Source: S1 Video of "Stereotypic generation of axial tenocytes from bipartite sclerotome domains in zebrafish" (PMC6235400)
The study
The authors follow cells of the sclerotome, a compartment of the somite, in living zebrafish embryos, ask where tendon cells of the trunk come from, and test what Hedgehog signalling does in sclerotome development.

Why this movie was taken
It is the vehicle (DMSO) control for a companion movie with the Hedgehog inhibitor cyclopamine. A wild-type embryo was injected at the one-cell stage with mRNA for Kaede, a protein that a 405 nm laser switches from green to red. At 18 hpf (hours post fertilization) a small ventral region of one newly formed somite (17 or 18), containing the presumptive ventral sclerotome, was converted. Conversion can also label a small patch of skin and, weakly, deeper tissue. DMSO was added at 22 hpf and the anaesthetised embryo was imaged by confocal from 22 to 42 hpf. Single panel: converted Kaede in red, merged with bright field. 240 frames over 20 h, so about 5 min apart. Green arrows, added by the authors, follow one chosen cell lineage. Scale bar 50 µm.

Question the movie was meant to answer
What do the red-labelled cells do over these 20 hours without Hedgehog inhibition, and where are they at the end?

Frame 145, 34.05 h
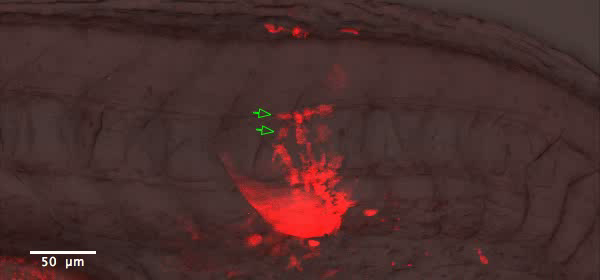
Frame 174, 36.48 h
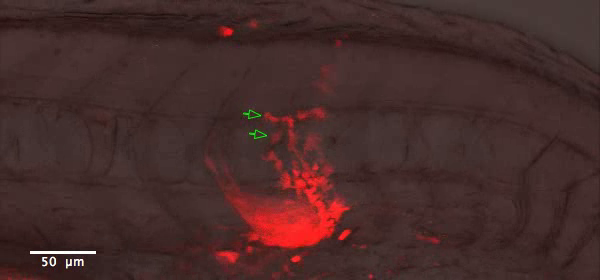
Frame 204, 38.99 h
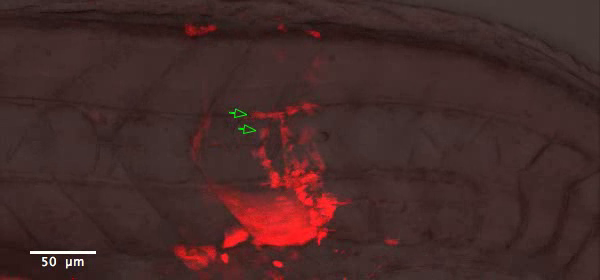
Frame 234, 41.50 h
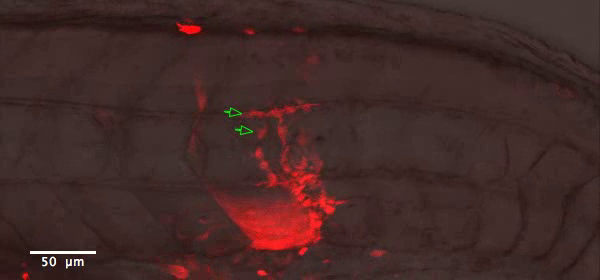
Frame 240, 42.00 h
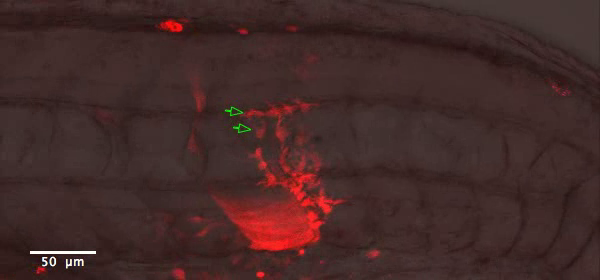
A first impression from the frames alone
A late strand climbs the anterior somite boundary and loses its broad link to the block. Seen: the anterior side of the block stays smooth while cells leave posteriorly. From about 34 h its corner draws out into slender strands. They reach the dorsal notochord edge by about 38 h and lie beside the neural tube from about 39.7 h, ending as slender bodies placed end to end. Inference: this is a second exit route, 10 h later and on another path, so timing and route may sort sclerotome cells into different fates. Future tendon cells or perivascular fibroblasts both fit. A labelled secondary vascular sprout must also be considered, because such sprouts are known to arise at about this age. The background does not mention a separate late route.

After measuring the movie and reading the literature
Late climbing strand is probably a vessel sprout
In one embryo a faint red strand climbs the front boundary of the labelled muscle block from about 34 to 41 hours; its timing, depth and path suit a growing blood-vessel sprout somewhat better than a second exit route for tendon-forming cells, but no vessel marker was imaged.

No vessel or sclerotome marker was imaged and the block hides the strand's base, so its identity cannot be settled here. The observation itself is sound, for one strand in one embryo. The space in front of the labelled block is empty at frame 130; a faint process then extends, lying over the notochord at about 34 h, passing its dorsal edge at about 38 h and lying beside the neural tube by 39.5-40.7 h, roughly 10 um/h. It is forked at 36.4-37.5 h, a single body at 38 h and two bodies at 42 h. Its link to the block fades to near background by 39.7 h. Compression blurs the onset by about an hour.

The first reader inferred a second, late exit route for sclerotome cells. Two facts weigh against a tendon fate. The authors found that 232 of 233 tenocytes came from the somite in front of their junction; this strand lies at the opposite edge of its supposed source. And above the notochord the strand leans 7-12 degrees forward while the somite boundary leans 32-34 degrees backward, in 4 of 4 time windows, so it leaves the junction. Its upper body appears in the authors' deep-slice panel, Fig 3C, so it is medial, where intersegmental vessels run. Venous secondary sprouts leave the cardinal vein at 30-36 h, and deep tissue in this preparation is weakly converted. I put a venous sprout cell at about 50%.

Some measurements go the other way. The strand is flush with the block corner when first seen and follows the somite boundary across the notochord. Its signal grows about eightfold, which requires a cell body to arrive from beneath the block. It is dimmer than the notochord-associated cells in 12 of 12 sampled frames, but deep ventral signal varies too much to name the source.

A perivascular fibroblast is the main rival, about 28%: the same group traced 112 of 170 directly to ventral sclerotome, and the vessel path suits it equally. Its described globular shape fits less well.

The strand is missing from the cyclopamine movie and from 2 of 2 other untreated Kaede embryos in Fig 1, as chance labelling would give, though absence in so few proves little. The paper pictures it in Fig 3 without comment. Both leading explanations are published cell behaviours. An endothelial reporter in the same experiment would decide between them.

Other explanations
Perivascular fibroblast from the ventral sclerotome, about 28%. For: PMC7644104 traced 112 of 170 directly to ventral sclerotome, many reaching dorsal vessel; sclerotome-lineage cells climb at 33-41 h in S5; it would use the same vessel path and depth, so points 2 and 3 above do not exclude it. Against: described at 3 dpf as globular with short processes; 170 of 170 came from the overlying somite, which does not clearly match an anterior-edge vessel but is not decisive; strand dimmer than notochord-associated sister cells in 12 of 12 sampled frames (median 13-22 against 29-40), though depth or division could cause that.
Tendon precursor or interstitial sclerotome cell by a separate anterior route, about 9%. For: it follows the boundary across the notochord; junctions fill at 37-41.5 h. Against: 232 of 233 tenocytes came from the somite in front of their junction; the dorsal path leaves the boundary.
Other, about 13%: weakly converted opposite side (S2A), somite-derived endothelium, glia, muscle precursor. Skin or superficial muscle disfavoured by Fig 3C. Drift, splice or display artefact: not supported, growth is progressive over about 100 frames.

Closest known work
Nearest: PMC6737902 (opened) and PMC8205915 (opened): secondary sprouts leave the cardinal vein at 30-36 h and remodel intersegmental vessels; same age and route, endothelial reporters used. PMC7644104 (opened): perivascular fibroblasts from ventral sclerotome along intersegmental vessels by 48 h; same lab, same route, different described shape. PMC6235400 (source, opened): tenocytes at the junction behind their somite. PMC10495111 (opened): somite-derived endothelium in the dorsal aorta, no climbing strand in passages read. PMC12425304 (opened): Pdgfra-guided sclerotome migration; no anterior late route in passages read. Left as new: only that a red strand of this kind appears, unremarked, in this movie.

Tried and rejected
Automatic corner window in both Kaede movies, and the pixel count for cyclopamine, catch the block itself, so absence there rests on the images. Bright-field variance for blood flow did not identify vessels. Brightness matching to deep tissue is not decisive: anterior deep signal medians run 15-62 and include bright cells, so an earlier reading that strand and deep tissue match was too strong. A faint spot two boundaries anterior, at most about 18 grey levels and stepped by compression, is too weak to count as a second sprout. A superficial position was considered and dropped because of Fig 3C.

